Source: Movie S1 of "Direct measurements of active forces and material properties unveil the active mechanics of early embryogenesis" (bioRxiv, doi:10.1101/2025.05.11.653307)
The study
The authors press a fluorescent bead, glued to the tip of a flexible vertical fibre (a cantilever), onto the epithelium of live transgenic quail embryos cultured outside the egg. A motorised stage moves the base of the fibre, and the tissue is filmed by confocal microscopy while an in-plane force is applied.

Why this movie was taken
It shows the long-time linear sweep assay, apparently under control conditions (38°C). The stage moves along x at a constant 150 µm per hour for up to 2 h, then is held still. Cyan: the bead (about 250 µm), coated with tissue adhesive. Gray: the epiblast reporter, probably tdTomato-Myosin as in the matching figure; the methods also mention membrane GFP, so this is not certain. Single panel; 10X objective likely. The printed clock (h:min:s) runs from 00:00:00 to 02:40:00 over 81 frames, about 2 min apart. Scale bar 100 µm.

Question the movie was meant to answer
How do the bead and the surrounding tissue move during the imposed stage movement and after the stage stops?

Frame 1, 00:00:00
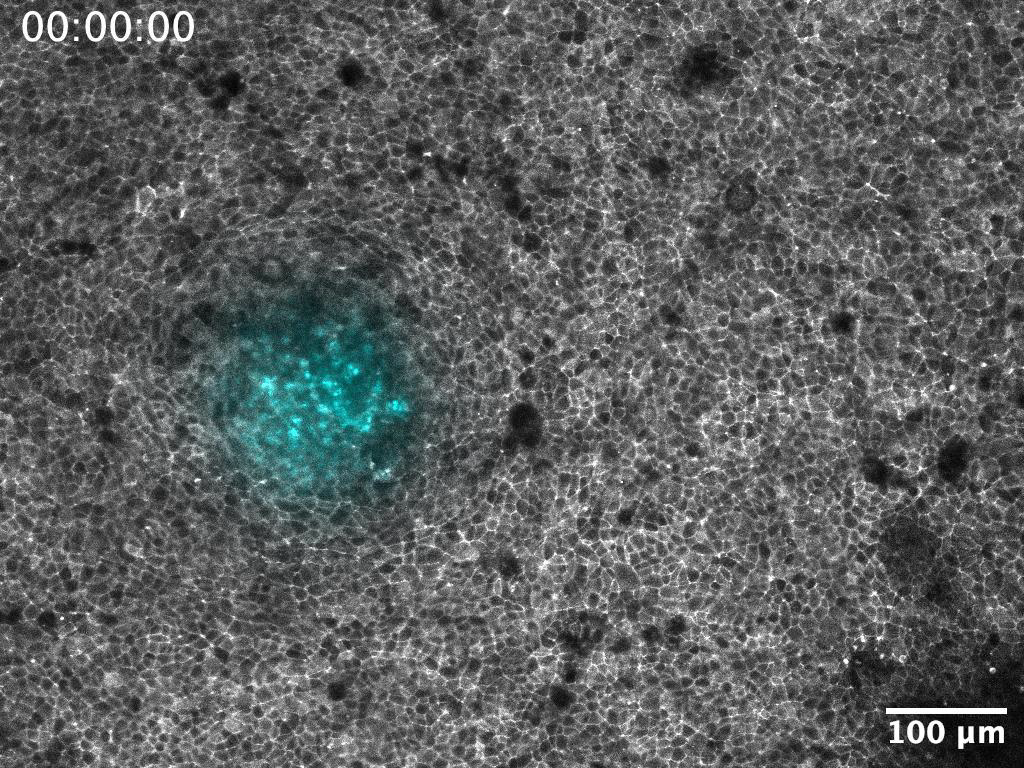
The epiblast, the epithelial sheet that builds the early quail embryo, is sitting at the start of the test as a continuous layer with a bead pressed into it. Its cells, roughly 10 µm across, are tightly packed and outlined by the reporter. If this is tdTomato-Myosin, the outlines mark actomyosin at the cell junctions, where motors pull on actin and adhesions pass tension from cell to cell. In avian gastrulation, this tension and regulated cell rearrangement, division and ingression let the sheet flow over hours without losing integrity.

The experiment asks how that sheet yields to a sustained in-plane force. The moving stage bends the fibre, which drags the glued bead and loads the attached cells. A mainly elastic sheet would stretch and then hold the bead back once the stage stops; a more fluid one would dissipate stress, letting the bead creep onward as the fibre unbends.

For now, cell outlines look mostly compact, with no obvious front-to-back asymmetry. Around the bead, cells form concentric arcs and dim, probably because pressing indents the sheet out of the focal plane. No tear is visible beside it. Scattered larger dark patches could be rounded cells or shadowing material; one frame cannot tell.

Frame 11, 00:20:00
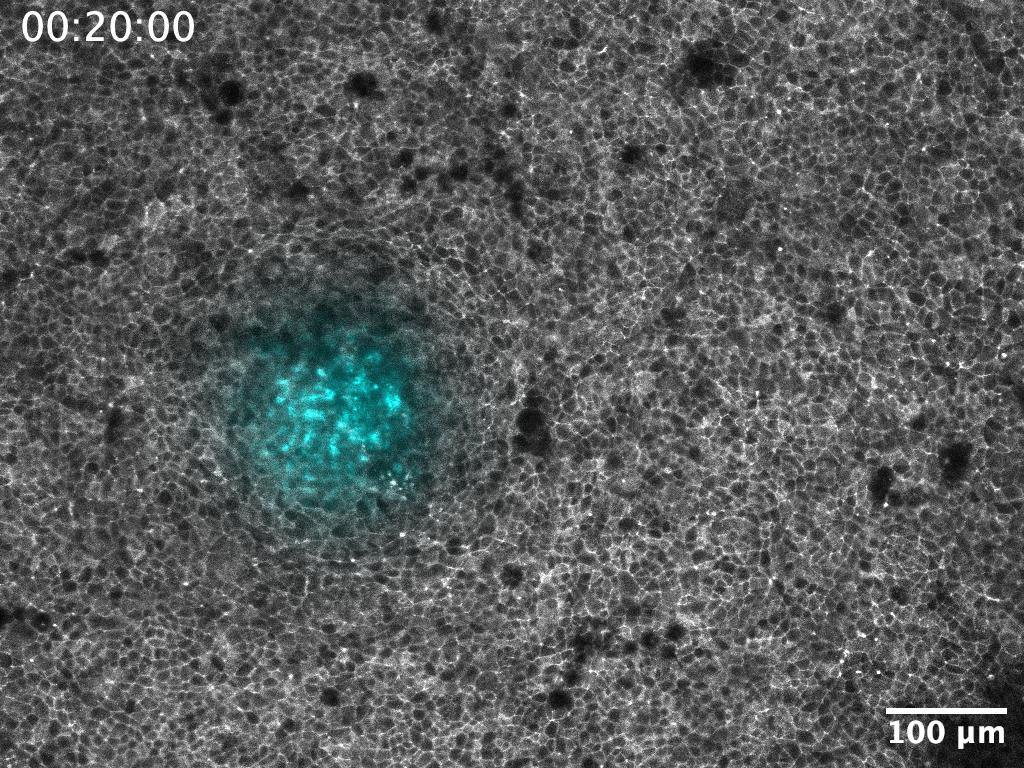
The epiblast is beginning to carry the load, and it moves with the bead rather than being scraped past. The bead advances about 12 µm along the pull, hardly at first and then at roughly 50 µm/h. Cells 100–180 µm behind it keep pace (about 11 µm) and those as far ahead move about 7 µm, while tissue beyond 250 µm ahead gains only 1–2 µm. Junctions therefore appear to transmit the pull across many cell diameters, with no visible tear or slip. If the stage started at time zero, its base has moved 50 µm, so most of that is probably stored as fibre bending. The slow start may mean that force is still building, or that the stage started late.

The bead also shifts about 10 µm sideways, and the sheet as a whole about 5 µm the same way, so not all early motion comes from the pull; intrinsic flow or settling of the embryo could add to it.

Cells show no clear elongation yet, so elastic stretch and flow cannot be separated. The bead's changed speckle pattern may mean slight rolling or a focus shift. Cell outlines emerge within one broad dark patch ahead, so it was shading or defocus, not a gap in the sheet.

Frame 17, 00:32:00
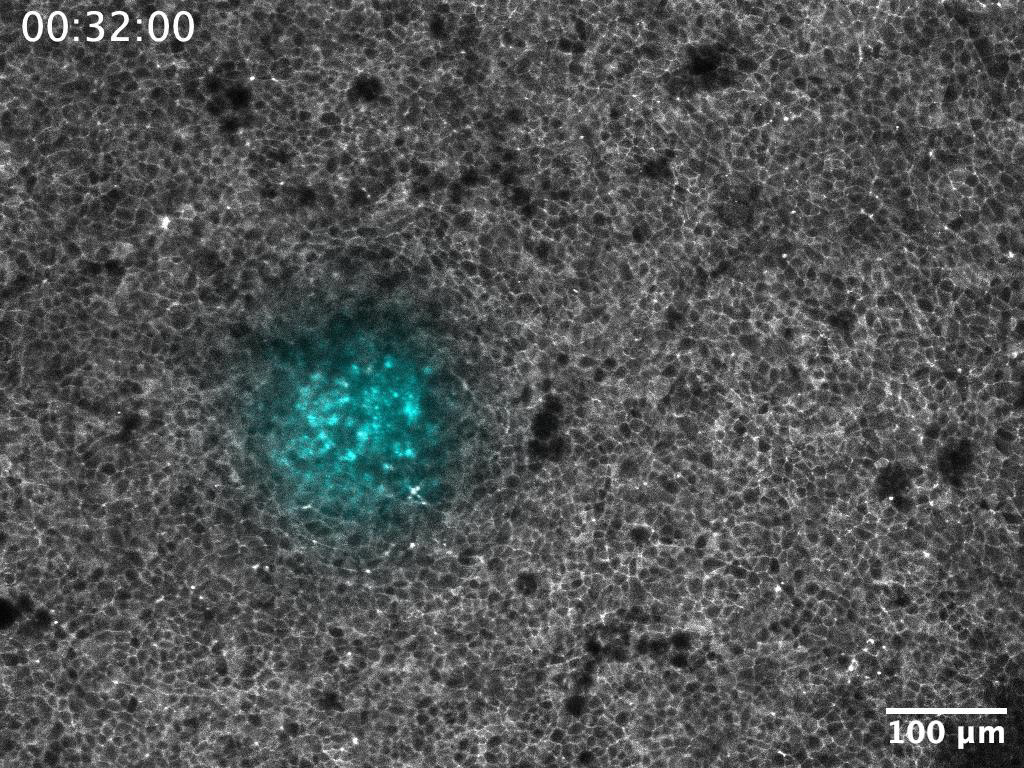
The epiblast is yielding faster and still moving with the bead as one attached sheet. The bead advances about 16 µm in 12 min, roughly 80 µm/h against an average of 35 µm/h before. The stage base should have covered 30 µm, so fibre bending, and with it the load, is probably still rising. Cells just behind and just ahead travel about 15 and 12–14 µm, and even those more than 350 µm ahead travel about 9 µm, so the pull now reaches far into the sheet. A dark body roughly 500 µm ahead stays still while the outlines around it advance, so it probably lies outside the epithelium. Cells still show little elongation and no gap opens behind the bead; elastic strain and flow remain inseparable while loading continues.

Scattered specks at the bead's edge gather into a starlike focus, possibly cells contracting around an extruding or damaged neighbour. Short, bright bars elsewhere come and go within minutes. If the reporter is myosin, some may be division furrows; in other avian embryo work, division helps cells exchange neighbours and makes the sheet more fluid (PMC7511600).

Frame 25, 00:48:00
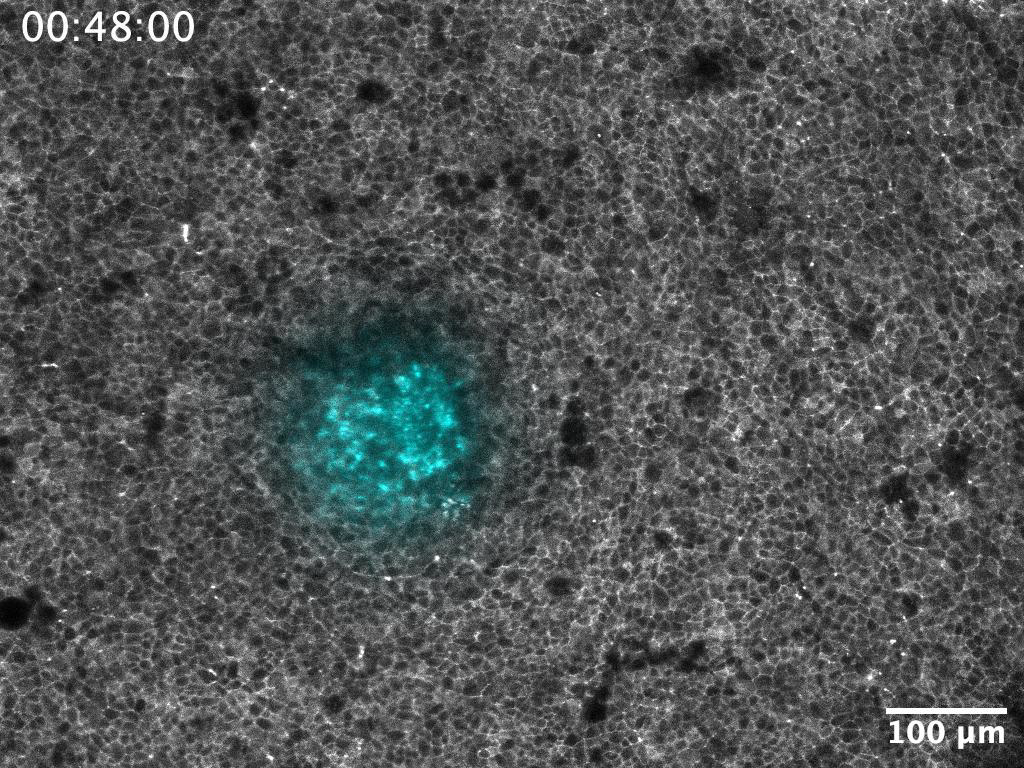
The epiblast keeps giving way, at a nearly constant rate that is still well below the drive. The bead advances about 24 µm in 16 min, close to 90 µm/h in both halves, against 40 µm expected of the stage. Fibre bending, and so force, is therefore probably still growing, but more slowly than at the start. A sheet flowing against viscous drag would do this; a purely elastic one should raise its resistance as it strains. Intrinsic tissue movement could also help: the bead drifts about 8 µm sideways and the sheet about 4 µm.

Tissue 100–180 µm ahead moves about 23 µm and tissue behind about 21 µm, against 15–17 µm beyond 250 µm ahead and about 8 µm far out on the flanks. The sheet thus shortens ahead, lengthens behind and shears along the bead's sides, without tearing. Cells ahead stay compact, while outlines behind begin to line up slightly with the pull, so cells take some strain as stretch and probably dissipate the rest by rearranging, though I cannot follow individual neighbour exchanges.

The starlike focus scatters into small dots, which fits cell debris better than a contracting ring. A bright bar on the bead's flank lasts nearly the whole interval, rather long for a division furrow.

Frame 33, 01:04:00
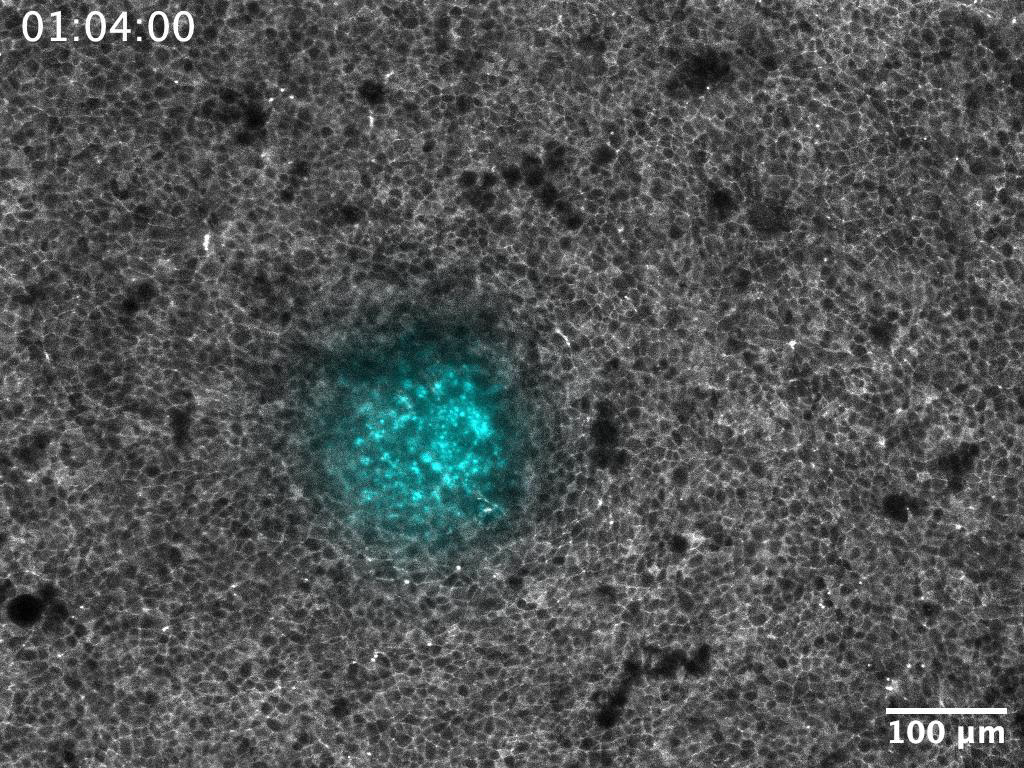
The epiblast keeps yielding at a slightly rising pace, still attached to the bead. The bead advances about 28 µm in 16 min, from roughly 100 to 110 µm/h. The stage should have moved 40 µm, so fibre bending is probably still rising. Continued near-steady movement suits viscous flow with some elastic loading, but only the stop can separate them.

Tissue just ahead and just behind each travels about 25 µm, while that more than 200 µm behind and more than 350 µm ahead still moves about 17 µm, so adhesion spreads the pull through a broad region. No gap opens, and cells ahead remain compact although the sheet there is shortening, consistent with rearrangement, though I cannot follow neighbour exchanges.

Dark bodies are imperfect tissue markers: a cluster above and ahead of the bead reshuffles, and another below it fades, perhaps loose or rounded cells. One bright bar behind the bead persists throughout and drifts with the tissue, fitting debris. By contrast, a bar ahead of the bead flares up within the last 4 min, about 17 µm long, with a cell's width of dark cytoplasm beside it; if the reporter is myosin, this is probably a contractile ring forming in a dividing cell.

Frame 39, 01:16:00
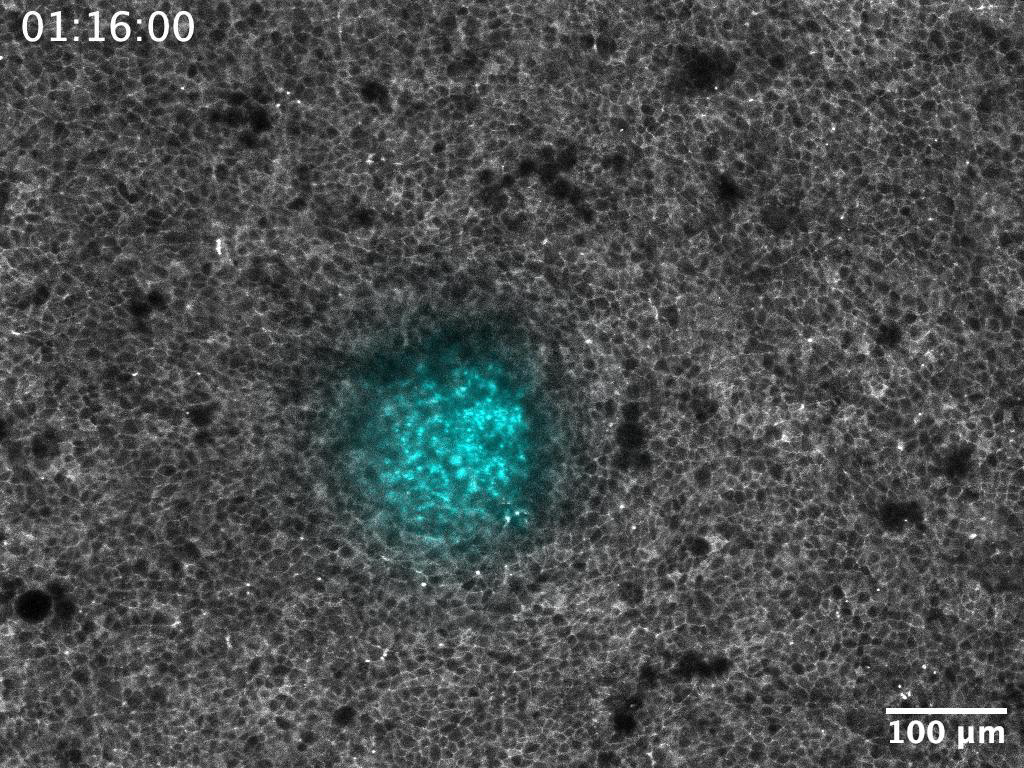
The epiblast continues to yield steadily, still moving with the bead as a sheet. The bead advances about 21 µm in 12 min, near 105 µm/h and unchanged from before, while the stage should have moved 30 µm. Fibre bending is probably still rising, but slowly: about 70% of each new step now becomes tissue displacement, as expected if viscous resistance increasingly balances the pull.

Tissue just ahead and just behind travels about 17–19 µm, against 13–14 µm beyond 250 µm ahead and 11 µm in the far rear. Cells 120–180 µm out on the bead's flanks move only 10–13 µm and those farther out about 7 µm, so neighbouring rows are sheared past one another as adhesion spreads the load sideways. No gap opens; neighbour exchanges remain unresolved.

The bright bar ahead of the bead shortens from one end and closes to a dot in about 8–10 min while moving with the cells. That is how a contractile ring pinches a dividing cell down to a midbody, so cells probably divide while the sheet is under load, and in other avian work division loosens contacts and lets neighbours intercalate (PMC7511600). The bar behind persists unchanged, which fits debris.

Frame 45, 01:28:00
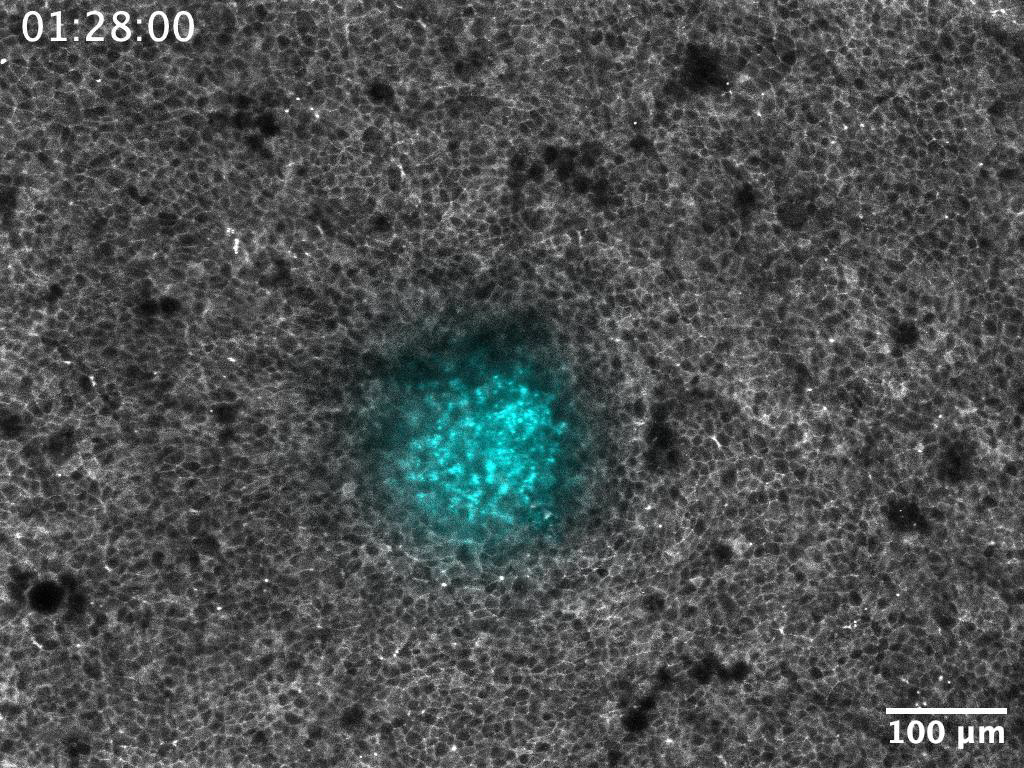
The epiblast is yielding a little faster, at about four fifths of the rate at which it is pulled. The bead advances about 24 µm in 12 min, near 120 µm/h and without a pause, against 30 µm expected of the stage. Fibre bending, and thus load, is probably still creeping upward but ever more slowly. That suits viscous resistance approaching balance with the drive, although intrinsic tissue flow could contribute: the bead drifts about 2 µm sideways while the far rear drifts as much the other way.

Tissue just ahead and behind moves about 21–23 µm, the sheet 250–350 µm ahead about 17 µm and the far rear about 16 µm, so cells still share the pull without tearing. Some dark bodies about 350 µm ahead move only 0–5 µm among these advancing outlines and probably lie outside the sheet.

Cells respond differently on the two sides. Behind the bead, outlines now lie visibly along the pull, equivalent to cells stretched to roughly 1.3 times as long as wide. Ahead, where the sheet is being shortened, cells are still about isotropic, so rearrangement or division has probably absorbed most of that compression.

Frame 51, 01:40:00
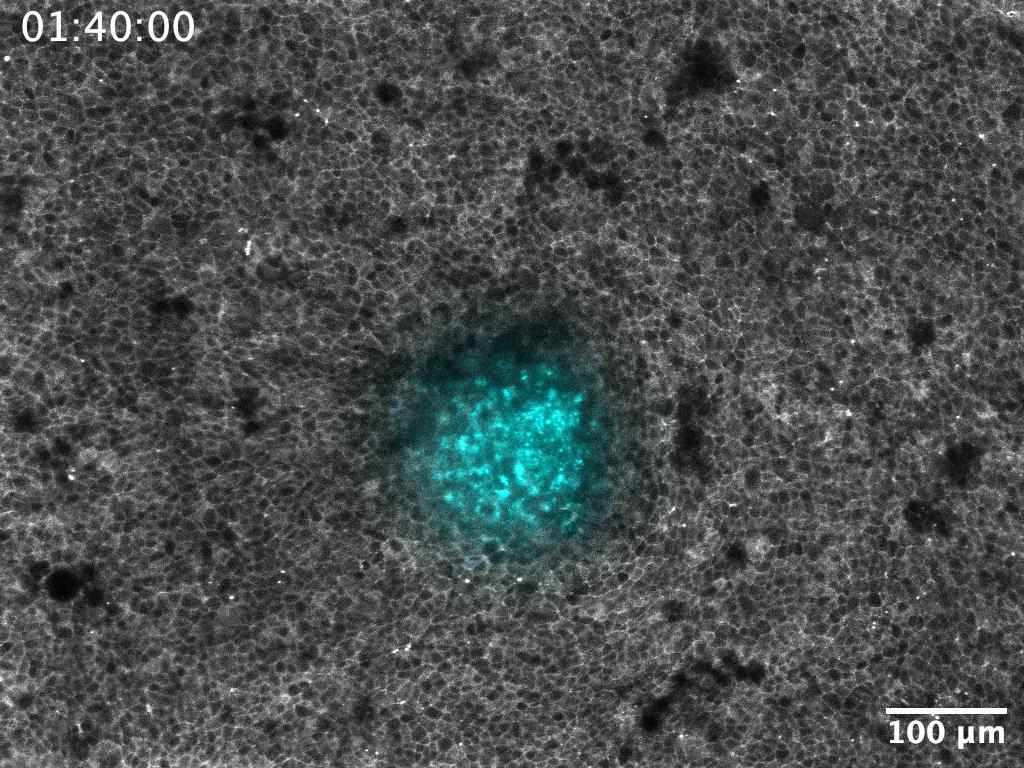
The epiblast keeps yielding at the same pace as in the last interval. The bead advances about 23 µm in 12 min, near 115 µm/h throughout, against 30 µm expected of the stage. Fibre bending is therefore probably still growing slowly, with the tissue taking up about three quarters of each new step.

The pull is felt across the whole region. Tissue just ahead and just behind moves about 19–20 µm, the sheet 250 µm and more ahead 15–17 µm, and the far rear about 12 µm, while cells far out on one flank move only about 7 µm. Adhesion spreads the load widely along the bead's path, with the difference made up by shear at its sides. The far rear also moves about 5 µm sideways, toward the bead's path, so the movement is not simple translation; tissue flowing in behind the bead and intrinsic embryonic flow would both do this.

No tear opens. Cells behind remain somewhat stretched along the pull and those ahead compact, still consistent with unresolved rearrangement.

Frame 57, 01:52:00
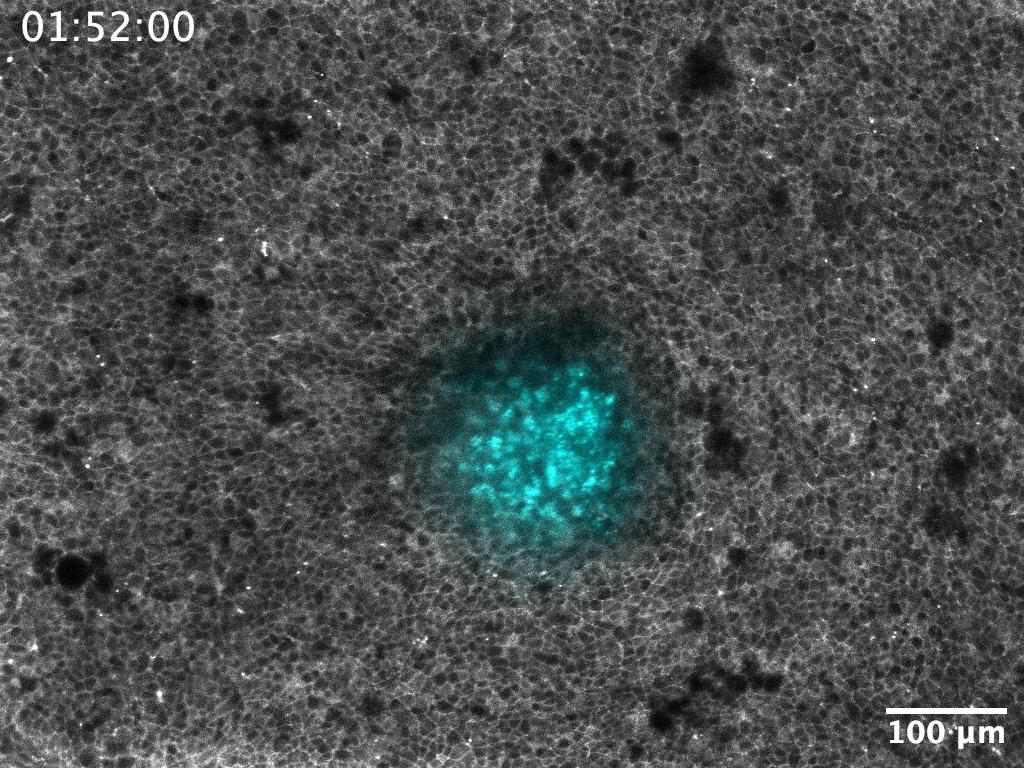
The epiblast is yielding at close to the imposed rate, smoothly. The bead advances about 26 µm in 12 min, rising from roughly 115 µm/h in the first 4 min to nearly 140 µm/h in the last 8. Against 30 µm expected of the stage, fibre bending has probably risen only slightly, so force may be nearing its plateau.

Cells share the pull widely: tissue just ahead and behind moves 21–24 µm, the sheet 250–350 µm ahead about 18 µm, and the far rear about 14 µm along the pull and 7 µm sideways. A body below and ahead hardly moves while neighbouring cells advance, so it probably lies outside the sheet.

The deformation since the start is now large. Tissue just ahead has shortened by about a quarter along the pull and widened by a similar amount, keeping its area; tissue behind has lengthened by about a quarter and narrowed. Yet cells ahead are hardly elongated across the pull, and those behind are stretched only about 1.3–1.4 times as long as wide. Cells must therefore have exchanged neighbours or divided, most completely ahead, although individual exchanges are not resolved. No tear opens.

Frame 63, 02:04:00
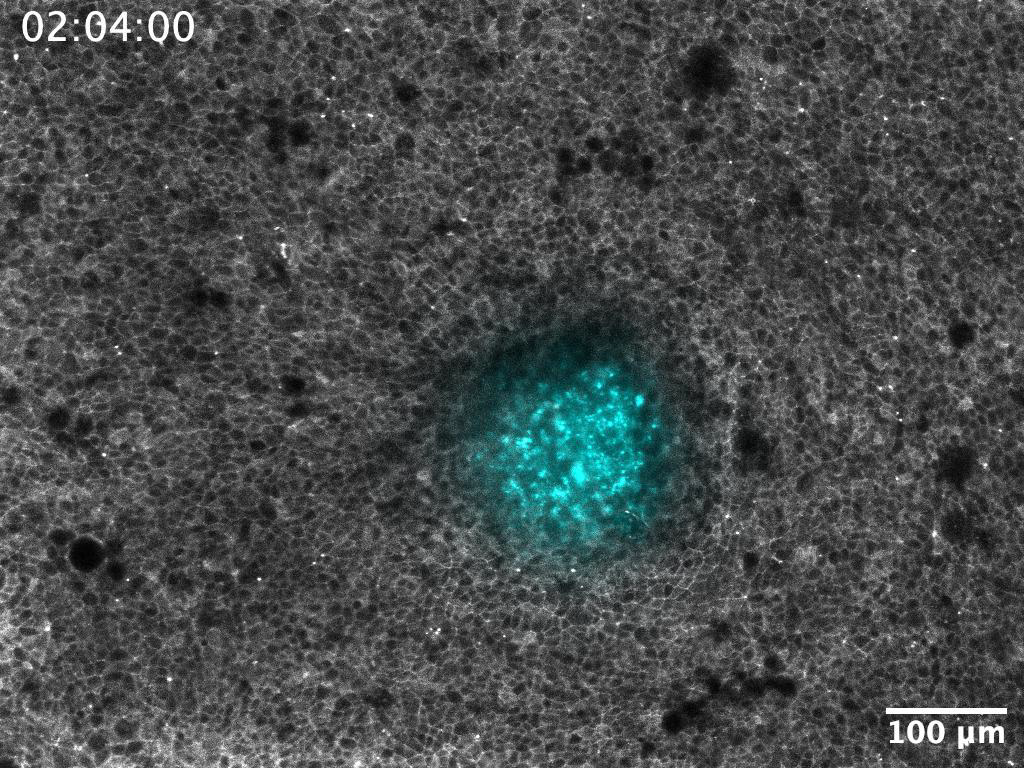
The epiblast appears to be entering the first minutes of the test's second phase, still yielding although the drive should have ended. The bead advances about 18 µm by 02:00, roughly 140 µm/h and the fastest so far, then only 6 µm in the next 4 min, with the last 2 min near 70 µm/h. Halving within two frames fits a stage stop at 2 h. The onward movement is then probably the bent fibre unloading as the sheet flows under its stored pull; a mainly elastic sheet already in balance would have halted. With so few frames after the change, intrinsic flow could still account for part of it.

The dark body and tissue just ahead slow with the bead, and tissue behind moves about 20 µm overall, so adhesion holds and no tear opens. Between bead and dark body, cell outlines lie increasingly across the pull, suggesting local compression. The far rear moves about 14 µm forward and 8 µm sideways, so background flow persists.

